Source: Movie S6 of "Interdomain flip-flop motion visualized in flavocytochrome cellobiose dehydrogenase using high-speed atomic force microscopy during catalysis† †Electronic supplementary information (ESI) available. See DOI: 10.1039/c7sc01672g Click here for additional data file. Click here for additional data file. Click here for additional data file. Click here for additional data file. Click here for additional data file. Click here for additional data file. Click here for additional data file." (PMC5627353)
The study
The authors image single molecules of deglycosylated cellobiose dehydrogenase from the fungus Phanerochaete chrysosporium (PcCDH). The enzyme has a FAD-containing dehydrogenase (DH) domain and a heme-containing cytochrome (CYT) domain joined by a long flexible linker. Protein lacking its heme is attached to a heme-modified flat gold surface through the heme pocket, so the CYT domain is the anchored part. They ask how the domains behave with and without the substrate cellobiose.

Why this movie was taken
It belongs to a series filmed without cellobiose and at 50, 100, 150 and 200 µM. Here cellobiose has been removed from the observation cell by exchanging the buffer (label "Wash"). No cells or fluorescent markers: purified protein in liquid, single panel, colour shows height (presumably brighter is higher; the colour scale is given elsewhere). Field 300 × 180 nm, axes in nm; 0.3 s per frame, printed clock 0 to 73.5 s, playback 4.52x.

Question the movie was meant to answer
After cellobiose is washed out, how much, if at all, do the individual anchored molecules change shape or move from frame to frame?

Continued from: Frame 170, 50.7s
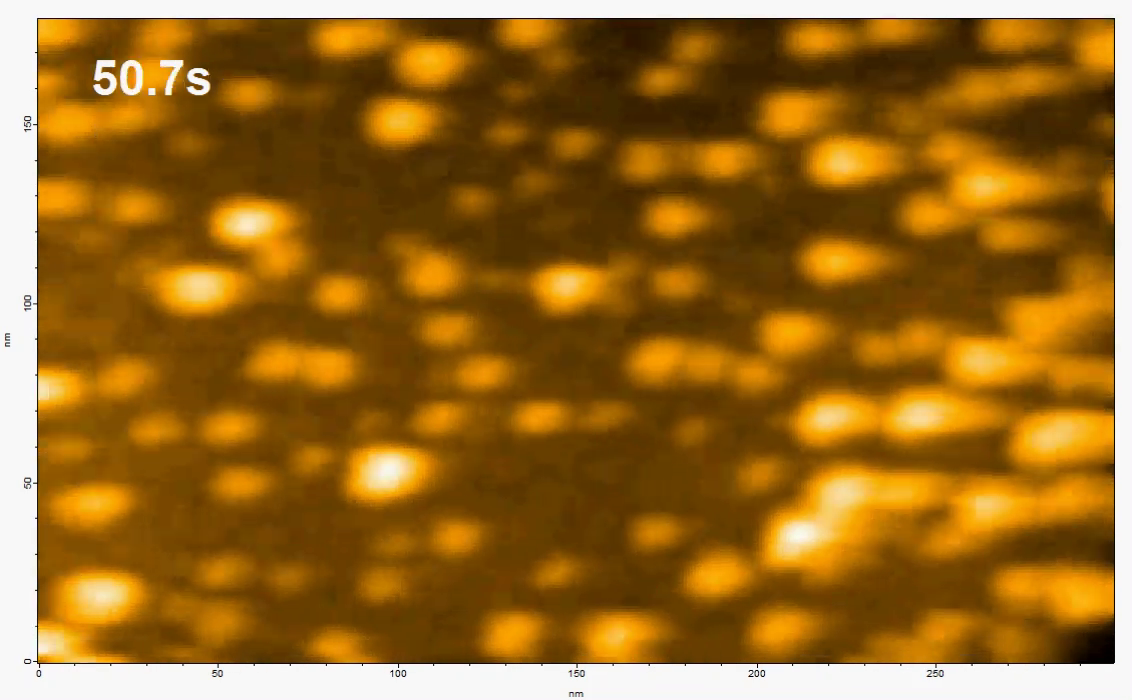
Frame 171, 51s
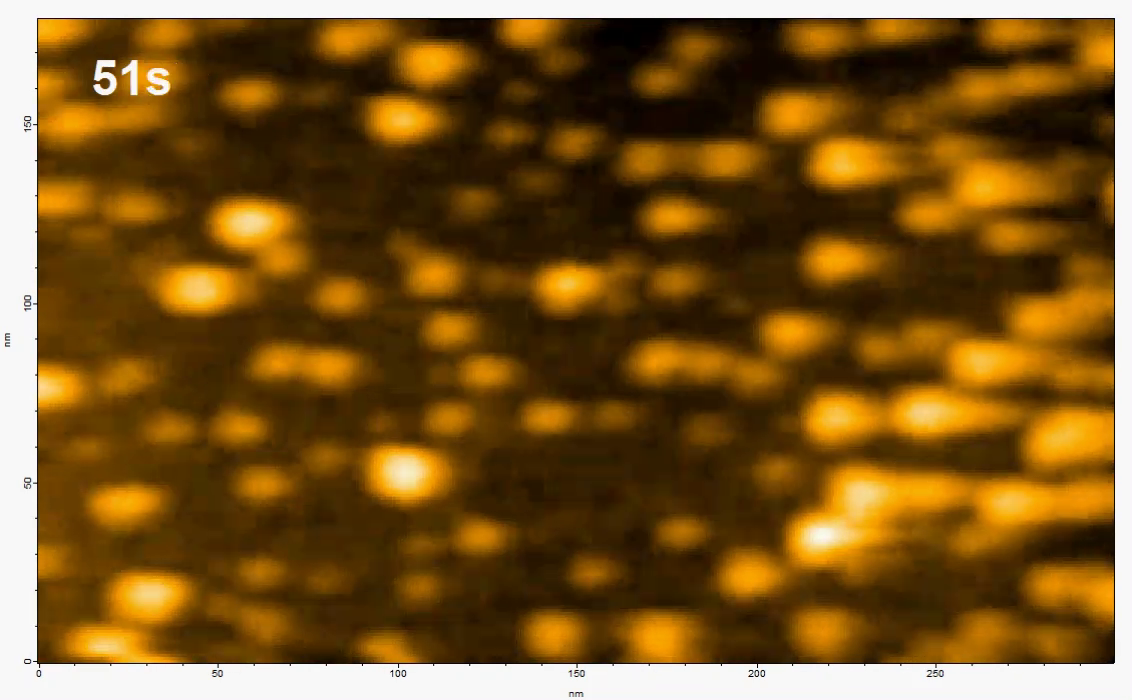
The anchored enzymes regain their earlier arrangement as a group, with no sign of individual release or domain swinging. The lowest rows, which lagged in the last scan, now move sideways by about 11-13 nm. The shift shrinks to about 4 nm around the tall molecule left of centre and to almost nothing from mid-field upward. This is the complement of the previous gradient, so the two steps together carry all rows by a roughly similar distance. That strongly supports a single slip during the previous scan, which recorded the lower rows before most of it had happened, and the CYT anchors appear to have held through it.

Several lower molecules that looked slanted are upright and rounder again, so their earlier shape was probably scan shear, not DH reorientation. The gold reads lower across the field, making faint molecules look slimmer without implying that they changed. Tails on the right persist toward the same side. DH probably keeps its average position.

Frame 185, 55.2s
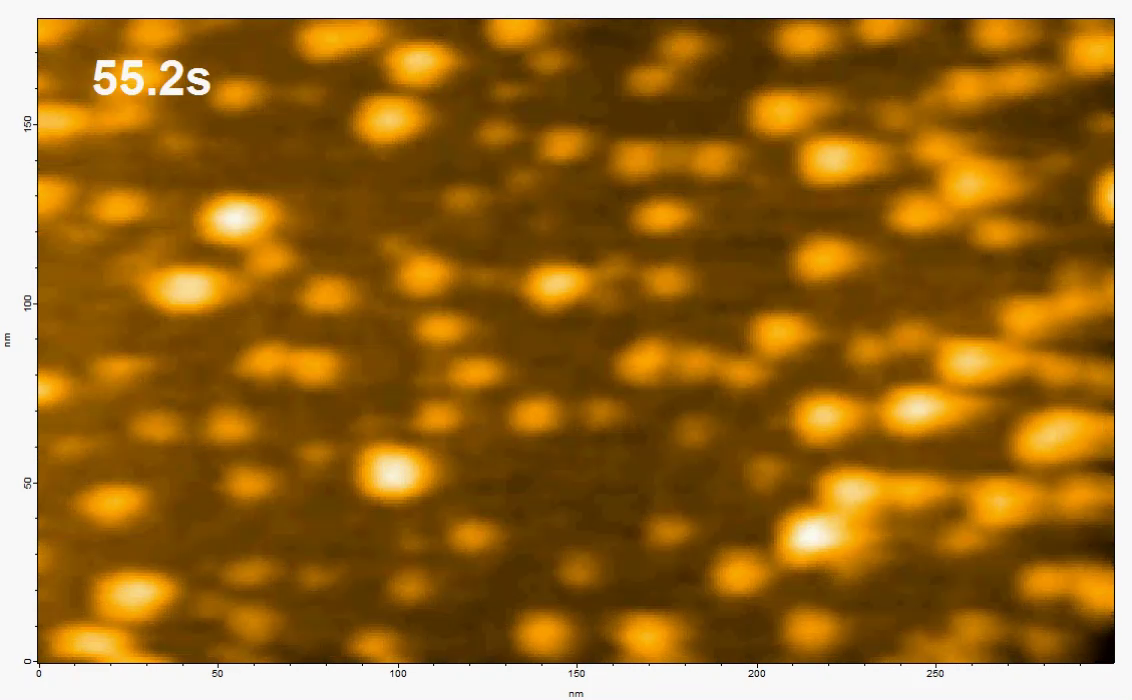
The anchored enzymes return to slow collective drift after the slip, about 3-5 nm over four seconds, with no clear hopping, detachment or domain swinging. Molecules across the field keep their order, and the central row of three and the touching tall pair hold their spacing to within a nanometre or two. CYT attachment therefore appears to have survived the slip without delayed release. The tall molecule at the right edge is carried further into view by drift and has not newly bound.

Right-hand molecules trail to the same side until at least 54.6 s, then become more compact together by 55.2 s, with partly merged neighbours reappearing at their old sites. This second shared recovery again favours tip tracking over DH domains retracting in unison. Several tall molecules read higher, but the gold rises too, so the frames do not establish a DH lift. DH probably keeps its average position without substrate; sub-frame linker motion remains unresolved.

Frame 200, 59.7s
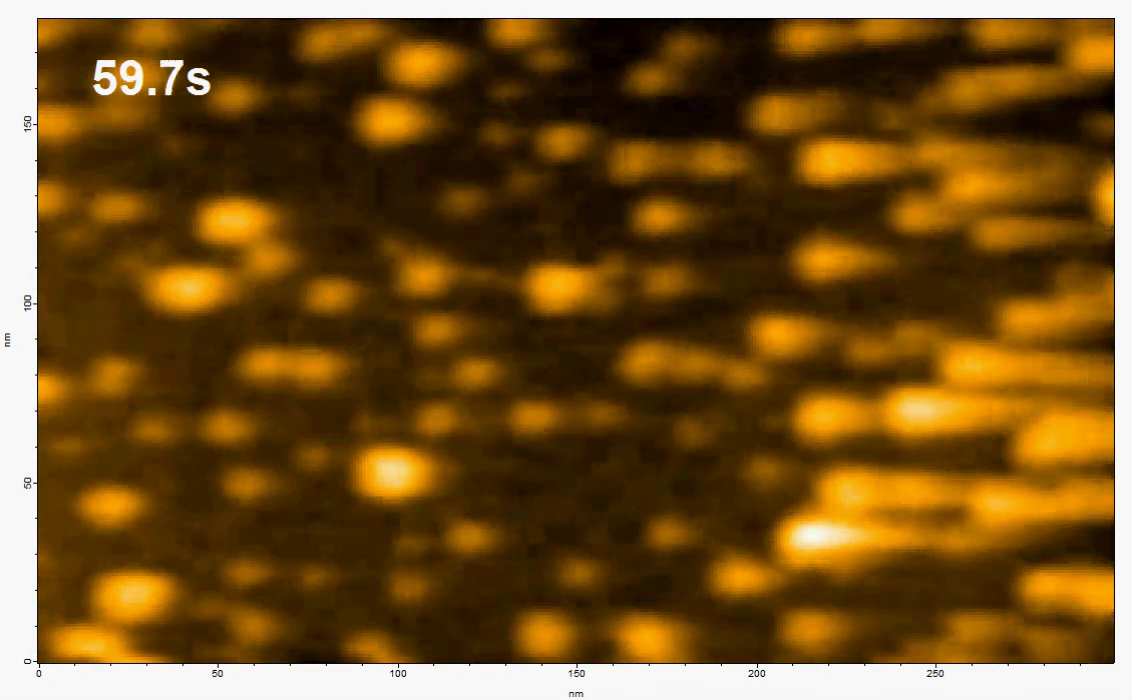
The enzymes again hold their sites without cellobiose, and none clearly hops, detaches or swings a domain out and back. Even the collective drift has nearly stopped, at about 1 nm or less over 4.5 s, and the central row of three and the left-hand molecules keep their spacing, so the CYT anchors still appear to hold.

One tall molecule at upper left loses height relative to its tall lower neighbour between about 55.8 and 56.7 s and stays lower, before the gold baseline falls. Its DH domain may have settled slightly, but it does not move sideways, and a change in tip contact remains possible.

From about 58.5 s the right-hand molecules grow long tails to the same side and neighbours merge, while those on the left stay compact and the gold reads lower. This third shared episode again points to poor tip tracking, not DH domains extending together. It does, however, hide any small domain motion on that side.

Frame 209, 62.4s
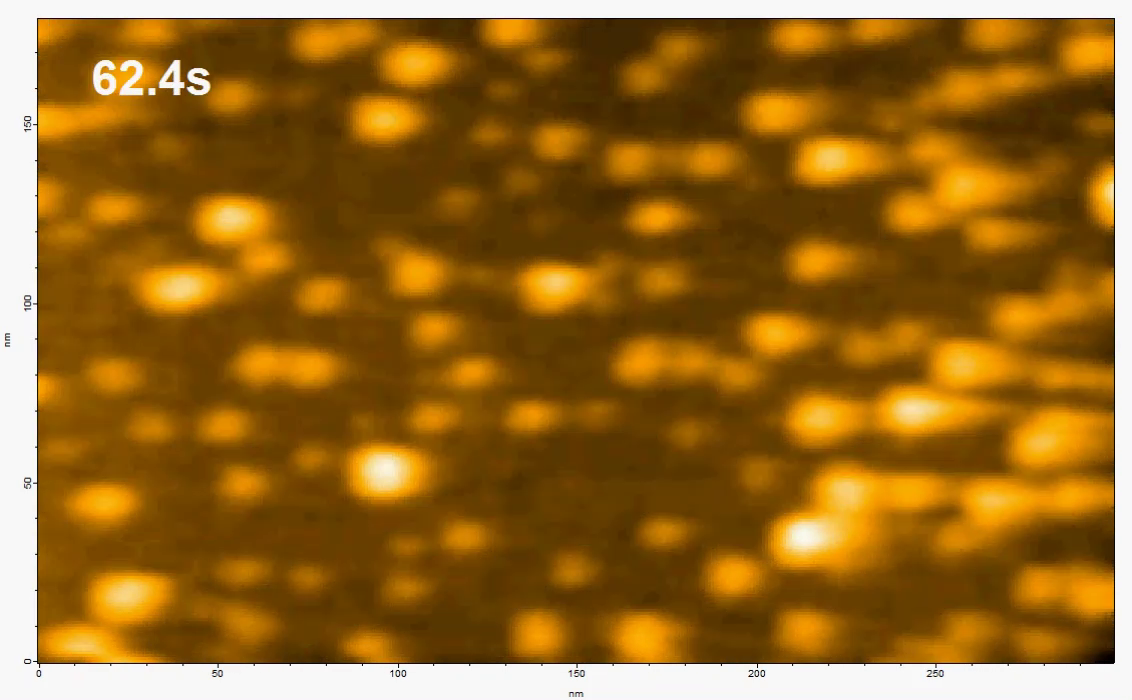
The enzymes remain at rest without cellobiose, and none that can be followed clearly hops, detaches or swings a domain out and back over these 2.7 seconds. The population drifts together by only 1-2 nm, with the left-hand molecules and the central row of three keeping their spacing, so the CYT anchors still appear to hold.

The right-hand molecules lose most of their long tails together, mainly between about 60 and 61.2 s, and neighbours that had merged become distinguishable again at their old sites. Some still trail slightly to the same side. Their return to the earlier layout indicates that the poor tracking had hidden no lasting rearrangement large enough to see, although brief or small DH movements on that side could have been missed.

Many tall molecules read higher, but the surrounding gold rises too, so this does not show DH domains lifting. DH probably keeps its average position with no substrate to reduce FAD.

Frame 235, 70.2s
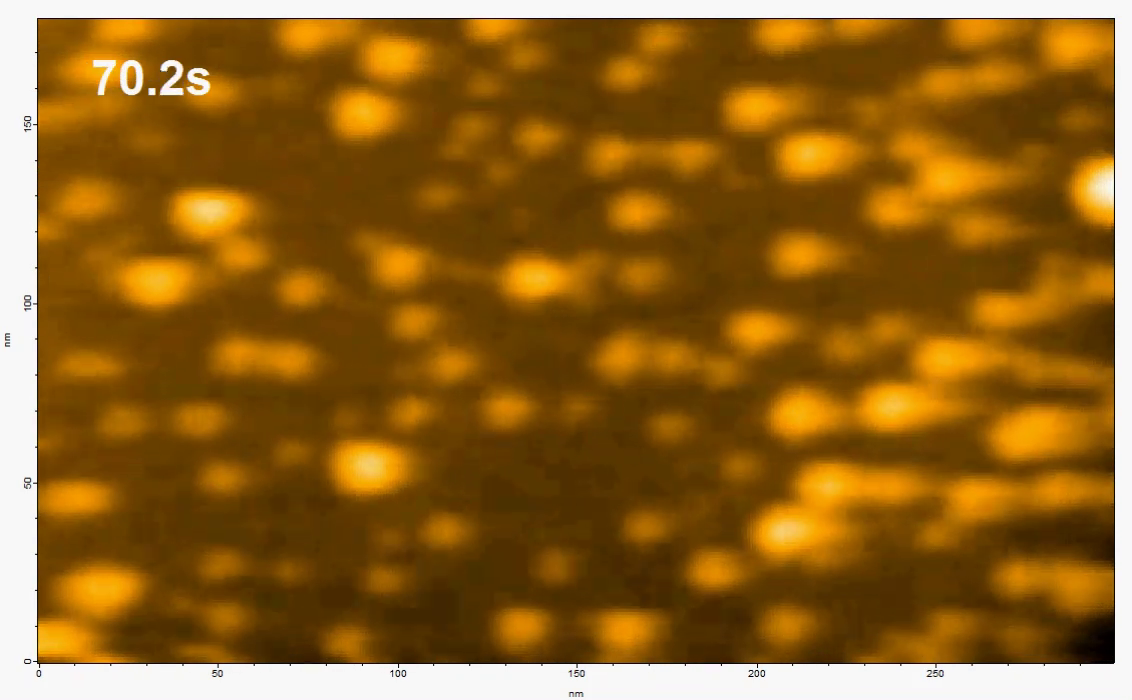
The enzymes still hold their sites without cellobiose, and over these eight seconds none that can be followed clearly hops, detaches or swings a domain out and back. Their shared drift picks up again, to about 5-6 nm, mostly after 66 s. The central row of three, the touching tall pair and the faint molecules all travel together, so the CYT anchors still appear to hold.

The upper-left tall molecule that had sunk towards its lower neighbour's height stands clearly above it again by about 64-65 s, so that change was reversible and left no lasting rearrangement.

At 65.1 s, several lower-right molecules fuse into one streak, and the isolated tall molecule far to their left is distorted at the same scan level. Both are back to their earlier shapes in the next scan, so a brief tip disturbance explains this better than DH domains extending.

Between about 67.2 and 68.1 s, tall molecules across the field lose roughly 15-30% of their displayed height together, then stay about level. DH settling in unison within a second is unlikely with separately anchored enzymes, so a change in tip contact or height baseline is more probable. DH probably keeps its average position, though small height changes in single molecules would be masked.

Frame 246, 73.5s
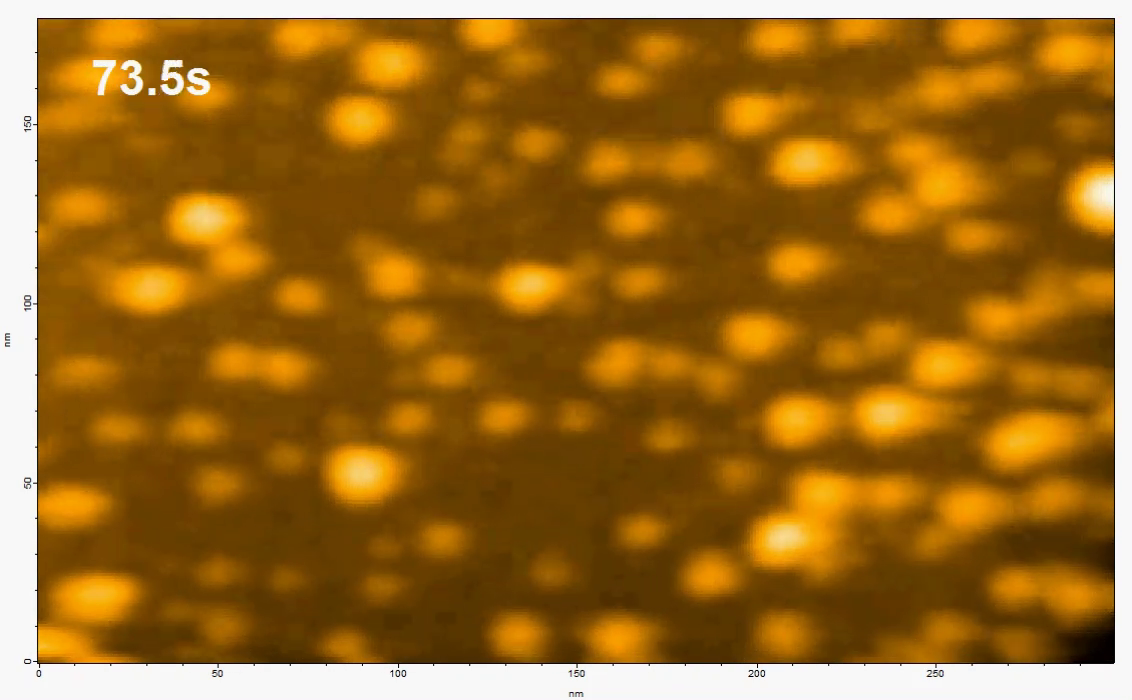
The anchored enzymes finish the movie as they began, at rest without cellobiose. None that can be followed clearly hops, detaches or swings a domain out and back over the last 3.3 seconds. They drift together by only about 2 nm, and close neighbours keep their spacing, so the CYT anchors still appear to hold.

The right-hand molecules gradually lose their shared tails and separate into compact outlines at their old sites, again as better tip tracking would produce. Several tall molecules read somewhat higher, but the gold rises too, so this does not show DH domains lifting.

Over 73.5 s, most enzymes thus show no resolvable movement beyond drift, despite the flexible linker. Probably DH rests in a stable position when FAD receives no electrons, although small or sub-frame motions remain hidden. Stillness alone cannot show whether substrate drives motion, or whether these enzymes remain active; that requires comparison with the cellobiose movies and a response to renewed substrate.

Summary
Cellobiose dehydrogenase takes electrons from cellobiose onto FAD in its DH domain and can pass them to the CYT heme. From other work, this requires the linked domains to approach each other, while CYT must be exposed to reach bulky acceptors (PMC4507011). Here CYT is anchored through its heme pocket, leaving DH tethered by the linker. After the wash, from 0 to 73.5 s, the enzymes stayed at their sites, with no clear hopping, detachment or domain swinging. The whole population drifted slowly, slipped sideways together by about 16 nm across the 50.7 and 51 s scans, then resumed drifting with its neighbour arrangement intact. Shared tails on right-hand molecules (about 35–42 s, 48–55 s and from about 58 s) came and went in unison, as did changes in gold height, which indicates tip tracking and baseline shifts. A few single molecules changed height, most sharply one on the right that dropped within one scan at 14.7 s. Most enzymes probably kept DH in a stable average position while substrate supplied no electrons to FAD.

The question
After cellobiose is washed out, the anchored molecules barely change shape and do not move independently by any amount I could resolve. Once the shared drift is removed, a typical molecule shifts by about 0.4 nm per scan, and only about 0.2% of steps exceed 2 nm. The movie answers this clearly for large, slow motions. The frames at 0, 22.8, 55.2 and 73.5 s show the same molecules in the same arrangement, including the central row of three and the touching tall pair. Measured the same way, about 1% of steps exceed 2 nm in the companion movie without cellobiose and about 8% at 200 µM, where outlines also flicker and break up. The enzymes after the wash therefore resemble the substrate-free state, which supports substrate-dependent motion, although imaging noise differs between the movies. The answer is only partial for small DH movements, because poor tracking distorted right-hand molecules (50.4 s, for example) and motion faster than 0.3 s is hidden. In solution, related enzymes populate both open and closed states even without a bound inhibitor (PMC4507011), so fast exchange could continue unseen. The wash movie alone cannot show that cellobiose drives motion, nor that these enzymes would respond to renewed substrate.

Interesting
First, the enzymes differ persistently in height: tall and faint molecules mostly keep their ranks throughout. They may have different DH–CYT arrangements or orientations, or be clusters or partly denatured protein. The persistence is fairly certain, the cause is not. Volume analysis, CYT-only controls and activity-dependent imaging could separate these.

Second, one tall molecule at the right lost about a third of its displayed height in a single scan (14.4 to 14.7 s), partly recovered at about 24–25 s, and ended roughly a fifth lower than before relative to its neighbours. The molecule beside it gained height from about 17 s and stayed taller, so the two swapped rank. The first drop is clear and local. DH settling, loss of loose material or a tip change that favours one shape could explain it, and I cannot choose between them. Calibrated height traces against local gold and neighbours, repeated at lower force, would test it.

Third, several close pairs and the row of three kept fixed spacing. They are probably separately anchored neighbours, though one enzyme with its domains apart remains possible for a pair. I am moderately sure. Sparser loading should remove chance neighbours, and cleaving the linker should release DH from true domain pairs. If they are neighbours, crowding might restrict DH motion, which the same dilution would reveal.

